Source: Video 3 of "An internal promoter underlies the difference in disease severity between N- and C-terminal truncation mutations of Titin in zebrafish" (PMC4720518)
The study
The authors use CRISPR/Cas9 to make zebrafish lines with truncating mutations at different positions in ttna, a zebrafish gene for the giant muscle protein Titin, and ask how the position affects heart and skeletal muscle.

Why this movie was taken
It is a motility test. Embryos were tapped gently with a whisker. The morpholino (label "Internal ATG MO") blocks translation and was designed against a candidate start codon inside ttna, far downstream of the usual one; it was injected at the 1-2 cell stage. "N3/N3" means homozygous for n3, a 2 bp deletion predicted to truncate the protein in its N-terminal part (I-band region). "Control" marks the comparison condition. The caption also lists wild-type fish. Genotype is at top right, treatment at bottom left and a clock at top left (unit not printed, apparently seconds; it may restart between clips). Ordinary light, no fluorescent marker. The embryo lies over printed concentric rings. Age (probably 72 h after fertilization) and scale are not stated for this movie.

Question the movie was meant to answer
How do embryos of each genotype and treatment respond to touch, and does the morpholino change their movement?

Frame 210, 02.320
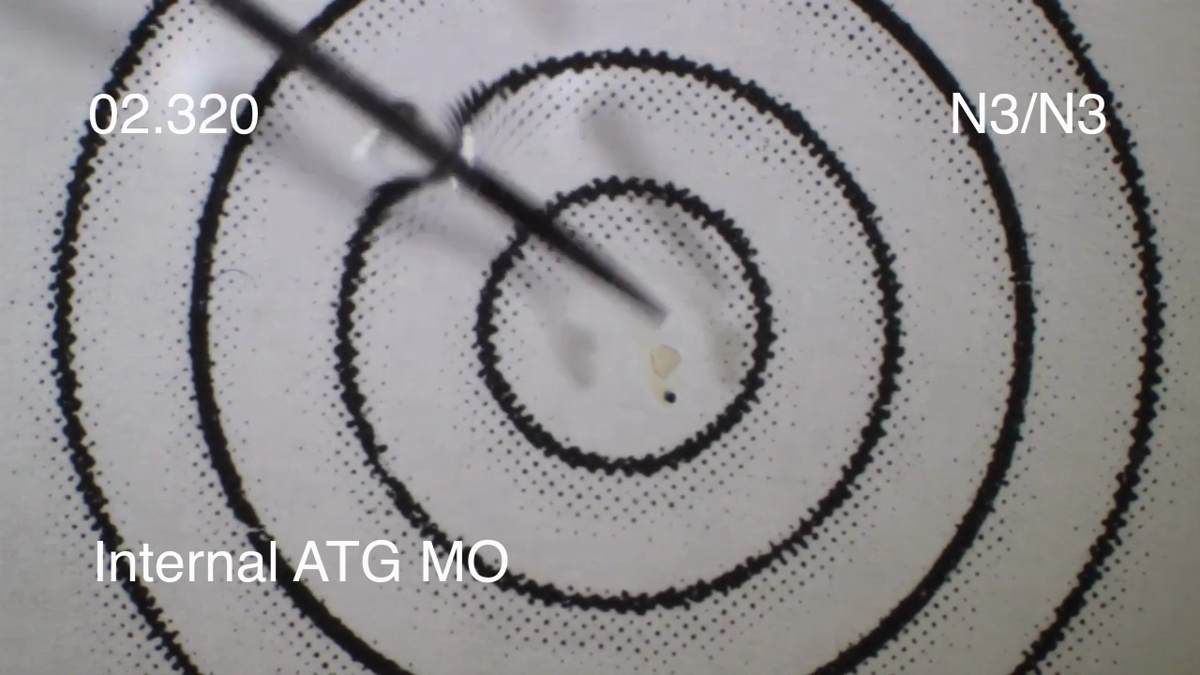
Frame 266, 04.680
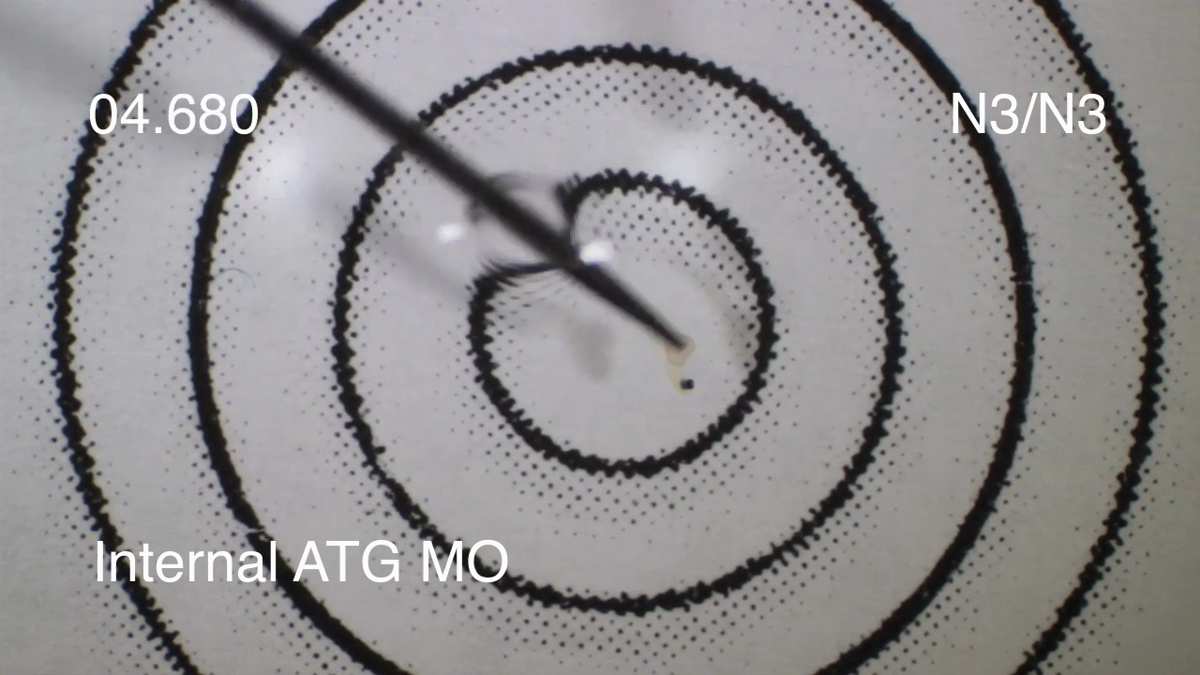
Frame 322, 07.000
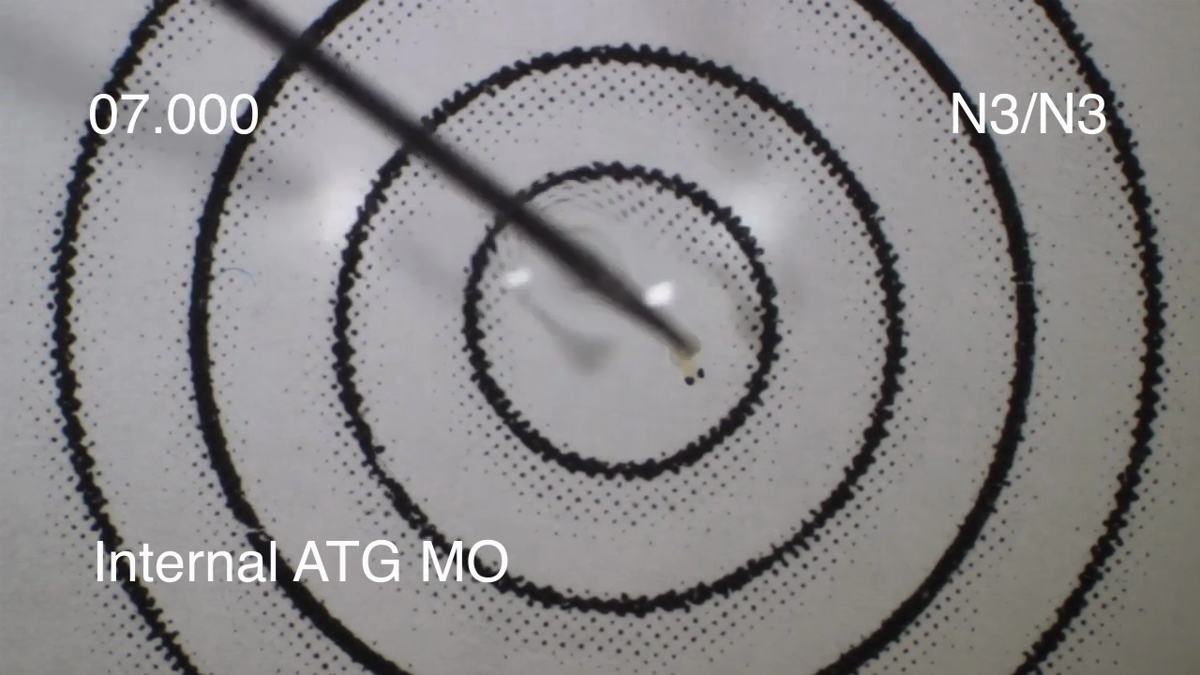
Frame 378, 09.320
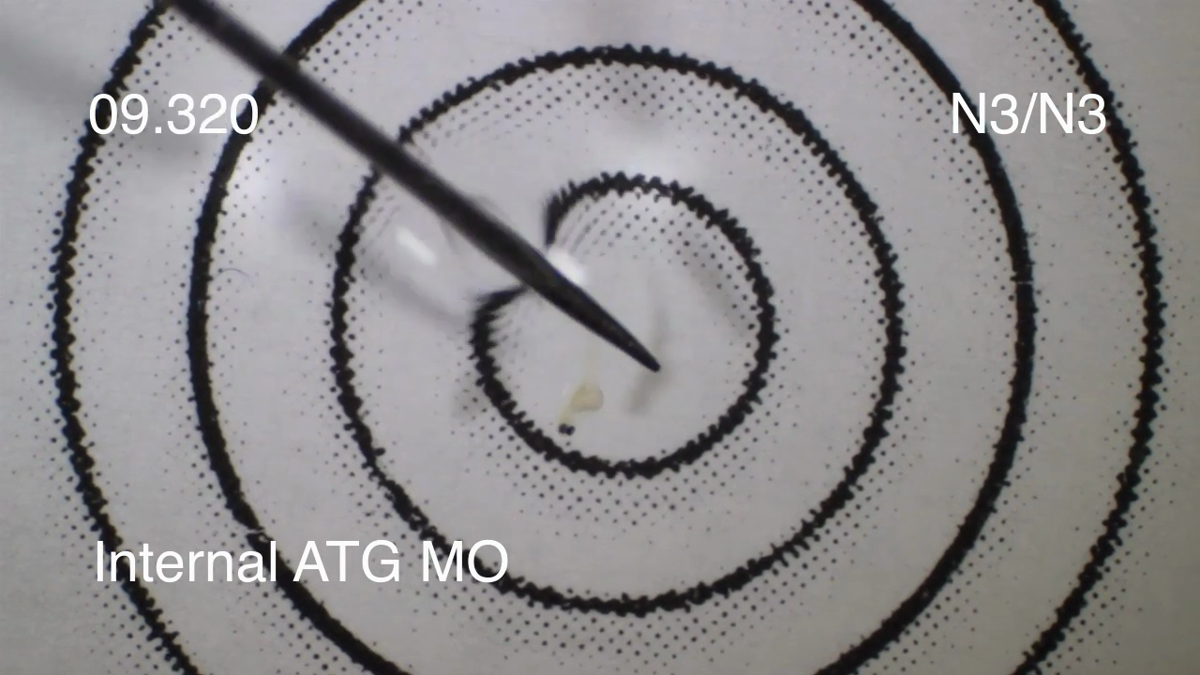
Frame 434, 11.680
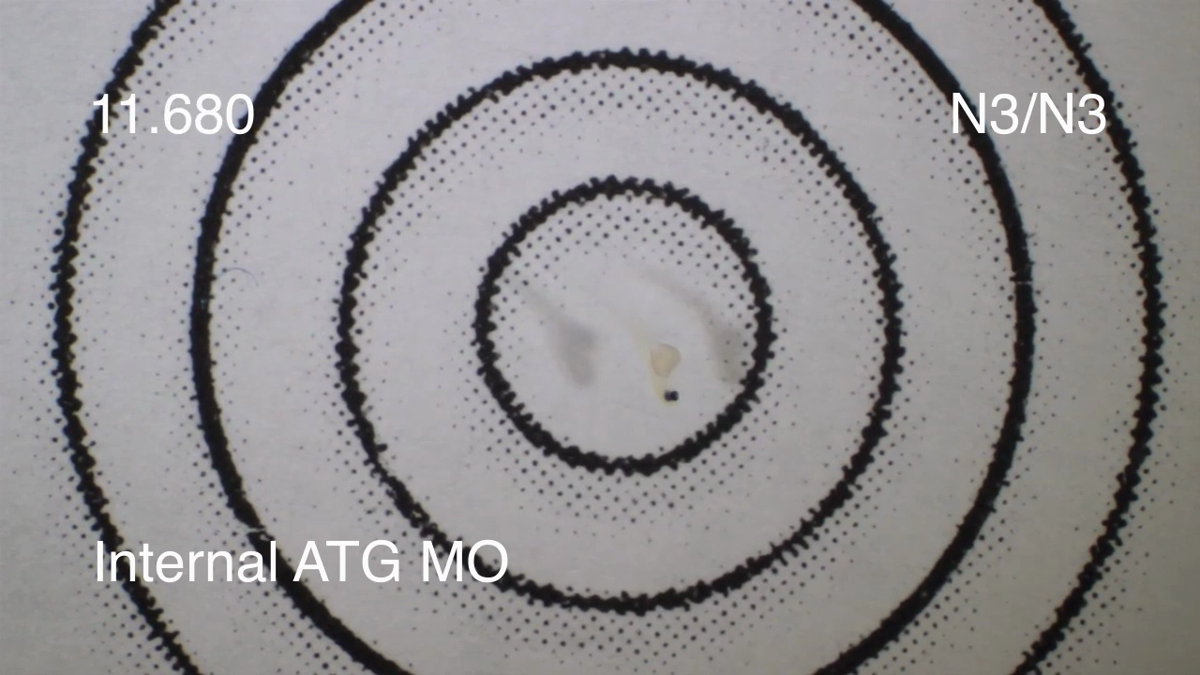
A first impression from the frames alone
Blocking the internal start codon is associated with near-complete loss of touch-evoked swimming in a mutant that otherwise escapes fast. Seen: the uninjected n3 homozygote leaves view within about 0.08 s of its first movement. The injected one never leaves the inner ring during more than seven seconds of prodding at the head, belly and trunk, and shows no coast, tail beat or delayed bout. Inference: an internally started C-terminal Titin may carry most of the trunk force in this mutant. If so, neither ttnb nor exon skipping is enough alone at this stage. The size of the effect is notable because morpholinos inside coding regions often block only partly and should act mainly on initiation at the internal site, perhaps on a separate short mRNA. Limits: one embryo per condition, no injected wild type in this movie, and no view of protein or sarcomeres.

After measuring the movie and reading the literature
Blocking a short Titin stops mutant fish swimming
One zebrafish mutant darted away from a probe while another, given a blocker of an internal Titin start site, was only pushed about, which is the result the source paper made this movie to show.

What the movie cannot test comes first. It holds one embryo per condition, no injected wild type despite the caption, no rescue and no view of protein or sarcomeres. It shows a difference between two fish, not its cause.

That difference is real. The uninjected n3 homozygote (1 of 1) lies still with the whisker near its tail, blurs in frame 79 and is gone by frame 80, while the whisker tip stays put. The injected n3 homozygote (0 of 1) never leaves the inner ring during more than seven seconds of handling. Of 264 measurable eye movements between frames, 10 exceed 8 px, and in 10 of 10 the whisker is touching, over or beside the embryo. With no whisker near, steps stay below 2.5 px, and it ends 1.3 px from where it began. Against this: those free steps exceed the pre-contact noise of 0.56 px and include slow settling, glare hides parts of some frames, and an automatic whisker-distance measure failed and was set aside. A tiny twitch remains possible.

In Video 2, 4 of 4 wild-type and n embryos swim off and 3 of 3 c embryos do not. No other movie contains an injected fish.

The likely cause, about 85%, is the authors' own: blocking Cronos, a short Titin from an internal promoter, removes what keeps n3 trunk sarcomeres ordered. The paper's Figure 4E shows the disarray and Figure 5A weak signal at the Cronos position after the morpholino, although c lanes also show bands near that arrow. Normal muscle in injected wild type is stated without data. Morpholino toxicity is the main rival.

The first reader's point about morpholinos inside coding sequence does not apply: this one targets the intronic stretch ahead of the start codon.

The paper reports this result in words and cites this video. A 2026 study reaches the same conclusion with stable mutants: truncations beyond the promoter paralyse embryos, and Ttn.1 alone is not enough. Its mutants truncated before the promoter only tremble at 3 days, weaker than the two n3 fish filmed here; that contrast is a note, not a finding.

Verdict: observation confirmed; interpretation supported by the paper's other data but untested by the movie itself, hence partly supported; nothing new beyond the source paper.

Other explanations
(1) Morpholino toxicity or off-target effect, about 8%: no injected wild type or rescue in the movie; against, wild-type muscle reported normal (data not shown) and genetic c mutants look alike. (2) Splicing disturbed near exons 115/116, about 3%: paper saw no obvious effect. (3) Sensory or neural failure, or a sick or dying embryo, about 3%: not tested in the clip; against, the muscle disarray in Fig 4E. (4) Filming artefact, about 1%: continuous clock, one scene change, repeated direct contact.

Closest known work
PMC4720518 (opened): same movie, same conclusion; nothing is left as new. PMC12854356 (opened; 2026): ttn.2 mutants truncated beyond the cronos promoter are paralysed at 3 dpf with no response to touch, and Ttn.1 alone cannot organise A- and M-bands; same conclusion with stable mutants rather than a morpholino in an N-terminal mutant. Differs: its lines proximal to the promoter give only a tremor on touch at 3 dpf, whereas n3 darts here. PMC7912658 (opened): review restating the morpholino result. PMC7478974 (opened): in adult mouse muscle Cronos does not replace full-length Titin. PMC5648102 morpholino guidelines: listing only, not opened.

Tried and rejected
Splice or duplicate frames as the cause of the disappearance: rejected. Self-generated bouts in the injected embryo: 10 of 10 large eye steps have the whisker at or beside it. Automatic whisker distance: unreliable, not used. The yolk track jitters several px even at rest and jumps at occlusions and glare, so eye steps carry the count. Automatic tracking of Video 2 failed where whisker and fish merged, and 366 of its 464 frame pairs are near-duplicates; it was scored by eye, unblinded. Slow return after frame 396: settling.

